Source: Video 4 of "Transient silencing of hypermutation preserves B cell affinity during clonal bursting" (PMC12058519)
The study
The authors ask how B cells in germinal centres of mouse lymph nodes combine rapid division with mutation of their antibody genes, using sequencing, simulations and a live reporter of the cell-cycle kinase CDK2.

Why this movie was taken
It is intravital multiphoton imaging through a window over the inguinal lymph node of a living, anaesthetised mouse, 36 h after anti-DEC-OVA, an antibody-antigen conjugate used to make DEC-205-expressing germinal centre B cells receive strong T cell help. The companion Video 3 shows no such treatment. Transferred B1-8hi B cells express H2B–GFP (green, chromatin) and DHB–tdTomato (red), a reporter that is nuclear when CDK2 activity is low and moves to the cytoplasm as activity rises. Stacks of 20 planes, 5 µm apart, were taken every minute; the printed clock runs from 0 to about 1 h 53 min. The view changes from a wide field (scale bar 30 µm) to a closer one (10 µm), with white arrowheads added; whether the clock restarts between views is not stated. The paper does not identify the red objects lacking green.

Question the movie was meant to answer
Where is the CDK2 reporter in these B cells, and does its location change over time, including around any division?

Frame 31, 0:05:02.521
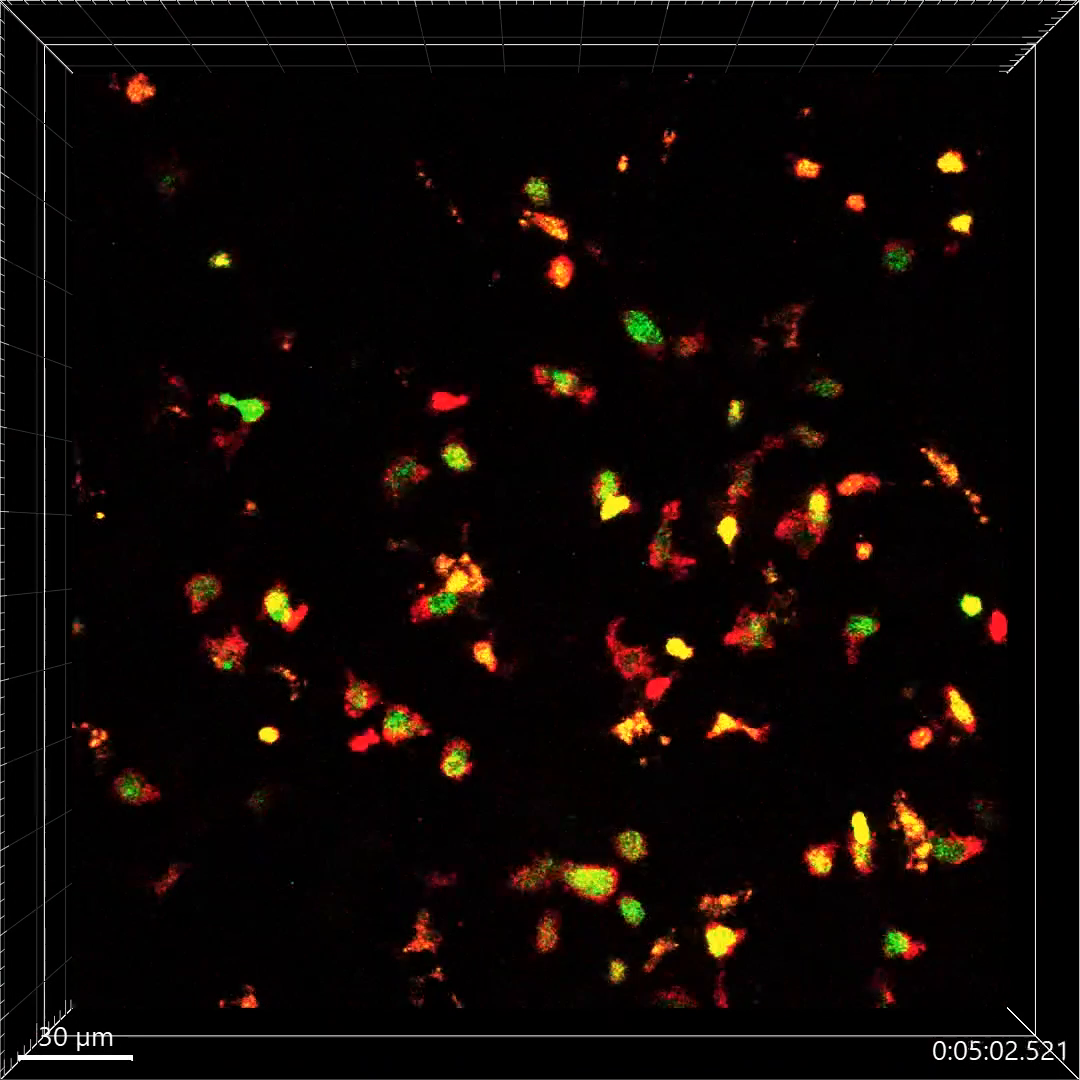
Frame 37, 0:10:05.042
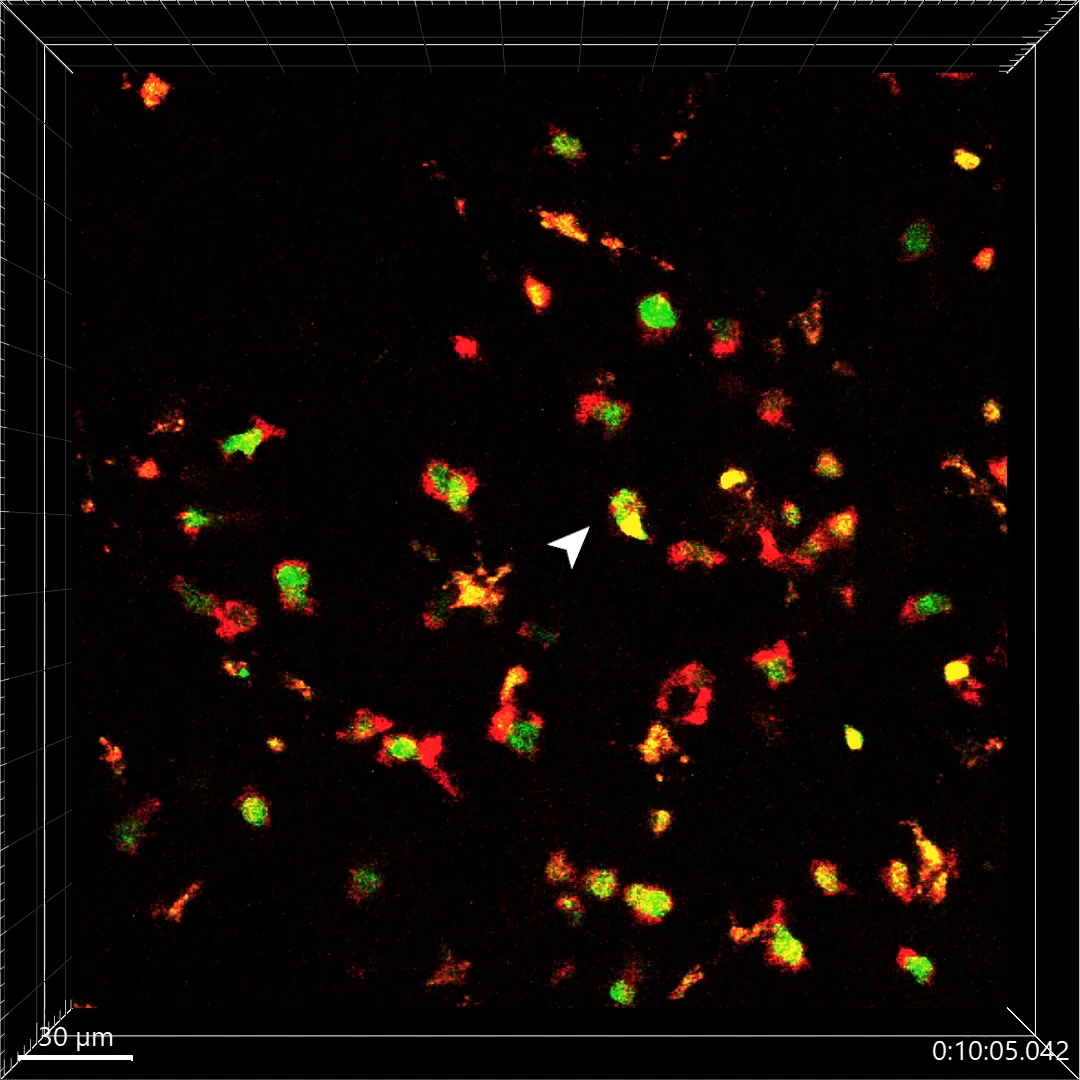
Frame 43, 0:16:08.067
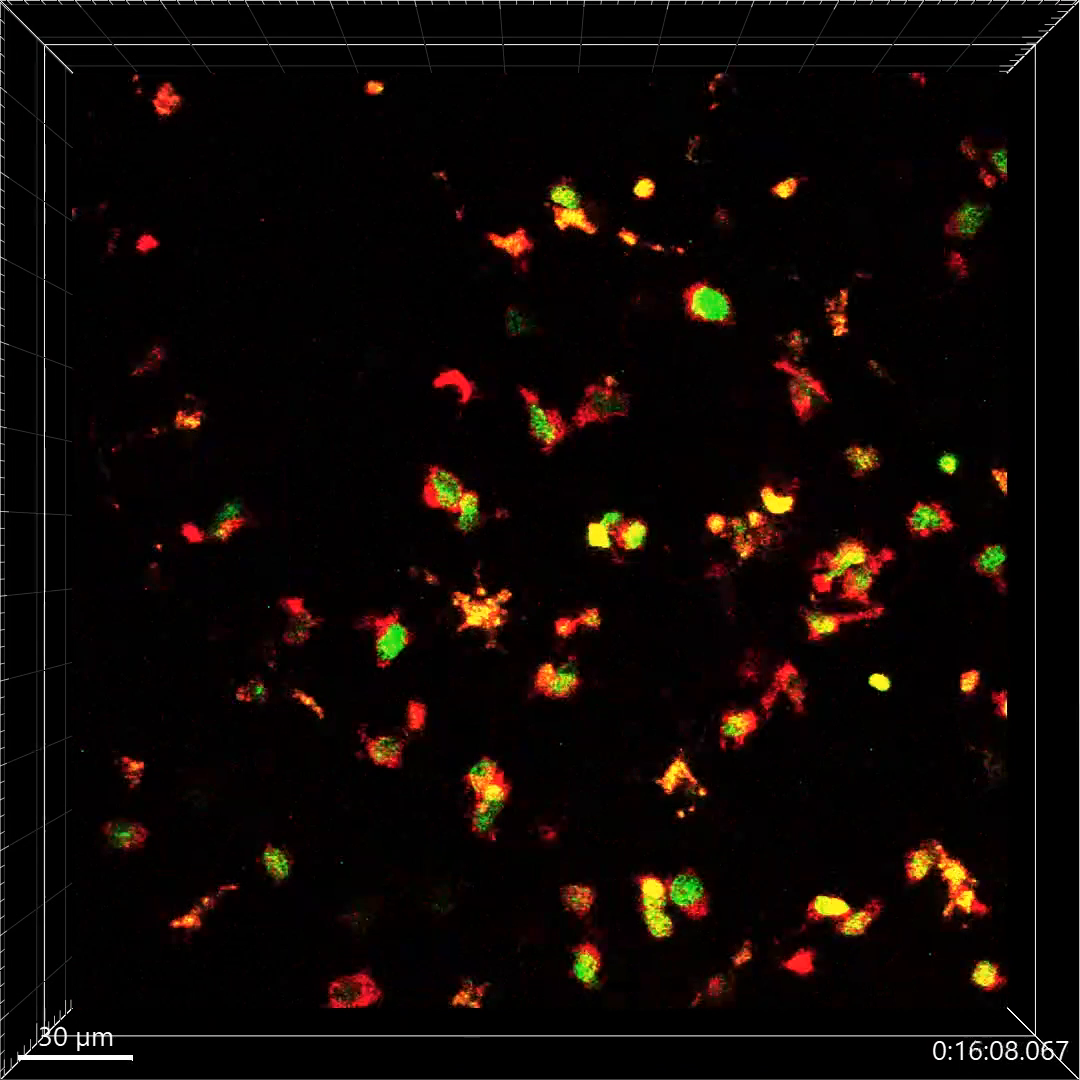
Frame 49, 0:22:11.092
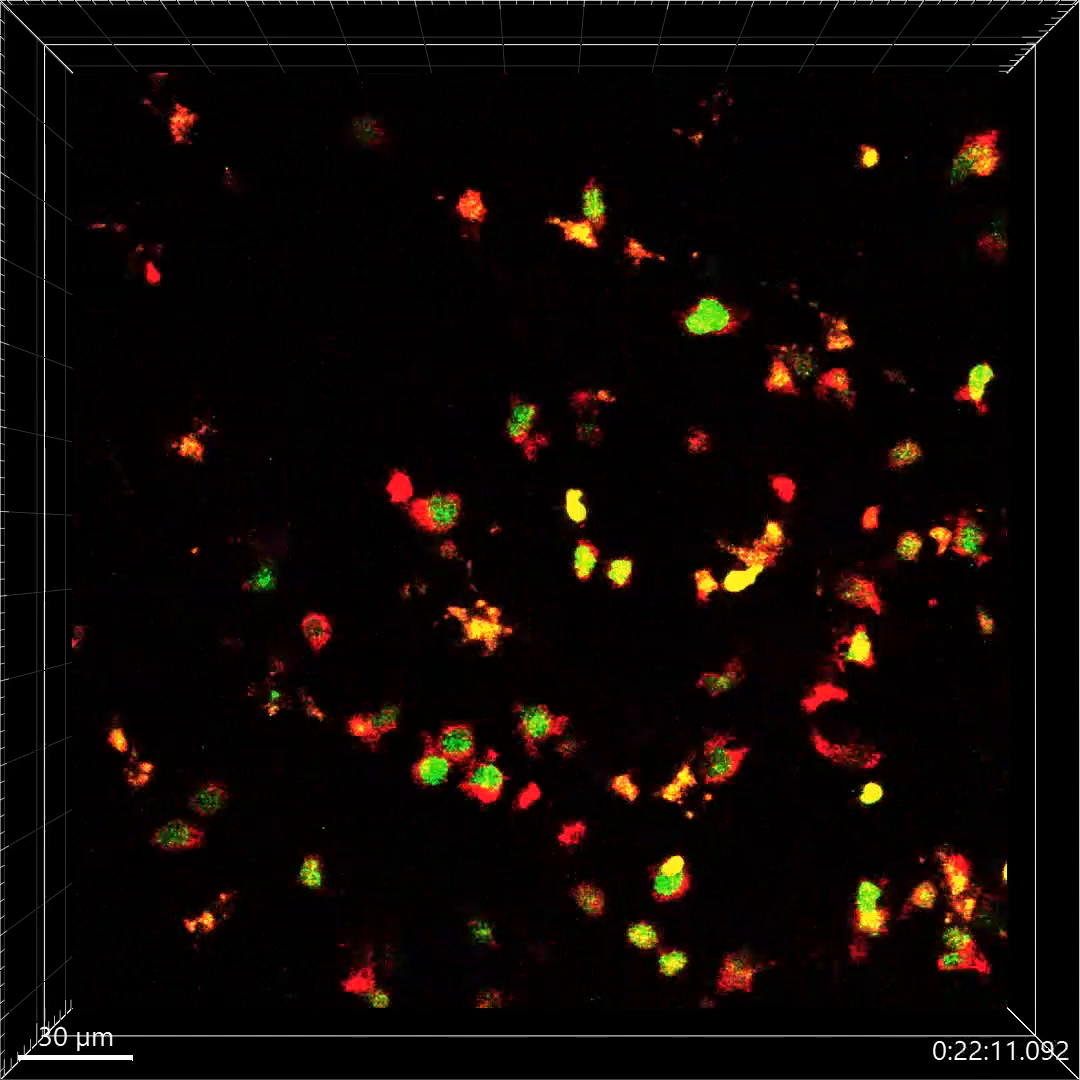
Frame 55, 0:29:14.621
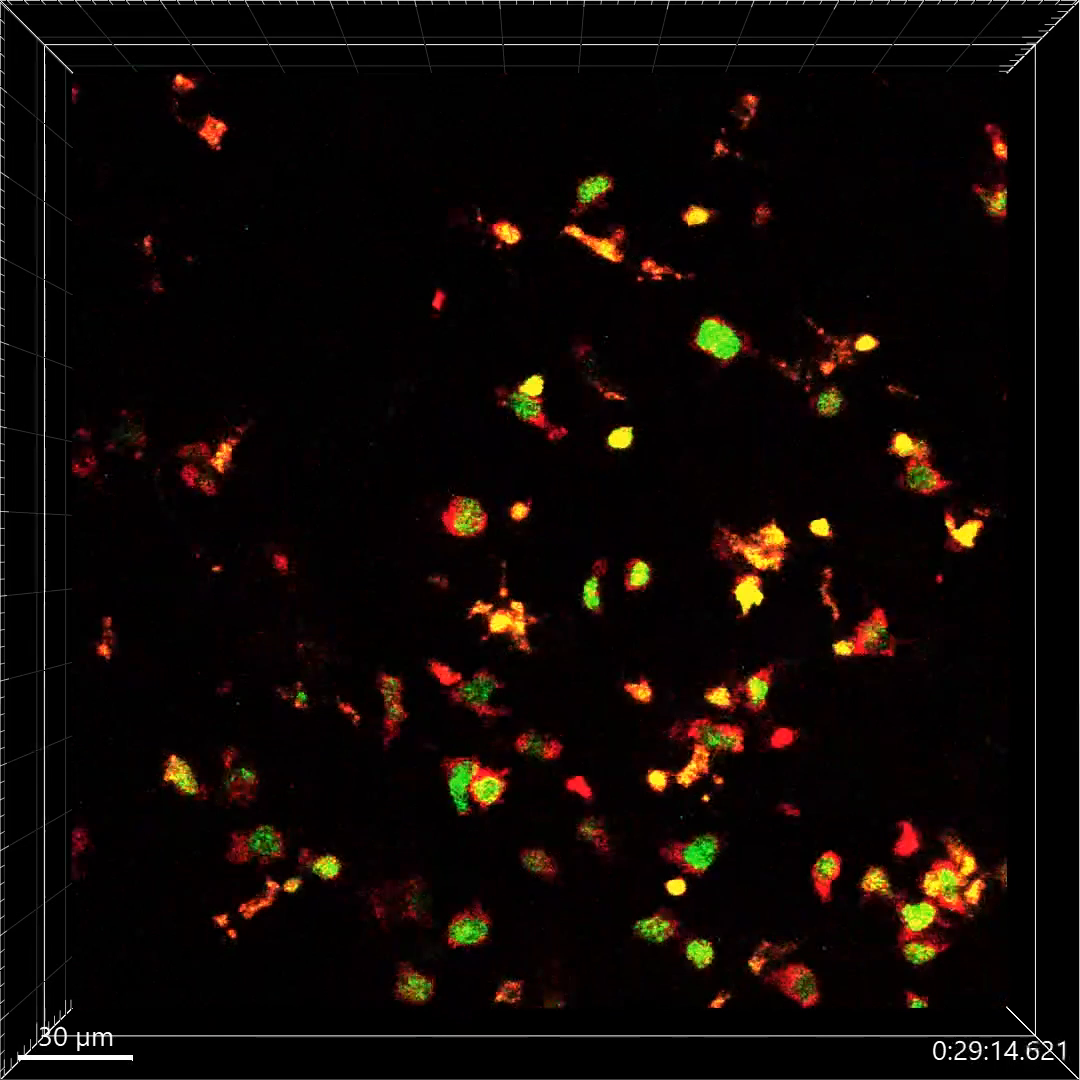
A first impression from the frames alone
A B cell bound for division stays nearly in place for about an hour before mitosis, so slowing does not begin at division. From about 0:05–0:10 to 1:18 this cell, with a reporter rim until 1:06–1:09, shifts only a few tens of micrometres. Much of that shift is shared with the resident branched cell above it, so it probably reflects tissue drift. Other reporter-rim cells crawl a similar distance in minutes. The first lower arrowed cell and the rounded cell above the central branched cell also look nearly stationary before they divide. Helped B cells may suspend migration well before mitosis, perhaps late in S or G2, or some may be held by a partner that is not labelled here. If so, CDK2-active cells fall into crawling and parked classes. Long-followed cells are also the easiest ones to choose, so selection bias is serious.

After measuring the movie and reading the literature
Some B cells slow down before dividing
In a living mouse lymph node, the three immune B cells that could be followed into division were already moving little for about 15 to 26 minutes before mitosis began, but some cells with no division seen were also slow, so slowing does not by itself predict division.

The deciding test, unselected 3D tracks aligned to mitosis, cannot be run on this projected movie, and the nearest substitute came out mixed. What follows is about a handful of cells.

Germinal centre B cells crawl, and must stop to divide. Does stopping begin at mitosis or earlier? Of five divisions examined, three could be followed for at least 15 min beforehand. All three were slow; one was clearly at rest.

The large arrowed cell is continuous from the first minute to division. Its reporter spreads over the chromatin at about 1:05-1:10; two masses appear at about 1:20. After drift correction it moved a median 15 um per 10 min in the first 20 min, 11 in the next 20, and 2.8 from 0:40 to mitotic entry. Resident cells disagree with each other by 3.8-6.9 um per 10 min, so the last value is a standstill within error. The first two are not, and they persist against the nearest branched cell alone (11.5, 8.7, then 2.8). So 'about an hour nearly in place' is overstated: parking lasted about 26 min. Drift was strongest in the early windows, so the contrast may be exaggerated.

The cell above the central branched cell moved 6.5, then 3.5 um per 10 min before entry at about 0:31, and the lower arrowed cell 6.0 um, with one interval of 12.9. Both are near the error floor. A fourth cell could not be traced securely; the first arrowed division comes too early.

To reduce selection I followed all detected rim cells at two times for 20 min by eye. Of 20 judgeable detections, 15 left or vanished and 5 stayed. Three of those five stays were two cells not seen to divide. One of them, followed for over an hour, moved 7-14 um per 10 min: less still than the first cell just before mitosis, but overlapping the other two. Other slow automatic tracks were not checked. Parked therefore does not mean pre-mitotic.

In untreated Video 3 the one dividing cell examined hardly moved for about 24 min beforehand, without drift correction, so boosted T cell help seems unnecessary; but a neighbour was equally still.

The paper measures only reporter ratios from these movies. A germinal centre model has B cells stop in M phase, and adherent cultured cells lose adhesions in G2. Pre-mitotic slowing in tissue would be a modest new case of known preparation for mitosis. Cause, G2 timing, partner contact and generality are untested, and selection is nearly as likely an explanation.

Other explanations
(1) Selection: slow cells are the ones that can be followed to division, and slow cells are common anyway. For: N1 and cell 9, the still neighbour in Video 3, other slow automatic tracks; the authors could not track B cells for long. Against: A's fall within one cell; 15 of 20 judgeable rim detections left or vanished within 20 min. 38%.
(2) Held by an unlabelled partner (follicular helper T cell, follicular dendritic cell) or a resident red/orange cell. For: E's site and the Video 3 cell lie beside such objects. Against: A is not visibly attached. Untested, no label. 10%.
(3) Drift, projection or display artefact: explains part of the paths and perhaps part of A's early speed, not its later stillness; z motion is unseen. 7%.
(4) Need for boosted T cell help: disfavoured by one untreated cell only.

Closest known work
PMC5165234 (opened, passages read) is nearest in system: a GC model compared with two-photon data in which B cells do not move during M phase. Same: stopping tied to division. Differs: a model rule, M phase only.
PMC6122981 (opened, passages read) is nearest in mechanism: cultured adherent cells lose adhesion complexes in G2, with disassembly several hours before mitosis. Differs: HeLa/U2OS adhesions, not B cells in tissue.
PMC12058519 (opened): same movies, no motility.
PMC6008520 (not opened; abstract opening only): CXCR4 and cell cycle in GC B cells.
Left as new: tens of minutes of pre-mitotic stillness seen in a handful of GC B cells in vivo. Searches found no such measurement; the 2007 GC imaging papers were not reachable and may contain it.

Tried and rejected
Automatic linking of all green nuclei: median 11.5 um per 10 min, but 2-min sampling of a crowded projection causes identity swaps and favours slow links, so not used as a control. Centroid following of E locked on a stromal cell; discarded. Phase correlation failed with an error; resident cells used instead. 'All parked rim cells divide': rejected by N1 and cell 9. 'Needs anti-DEC-OVA': disfavoured by one Video 3 cell. 'About an hour of parking' for A: rejected by its motion before 0:41.

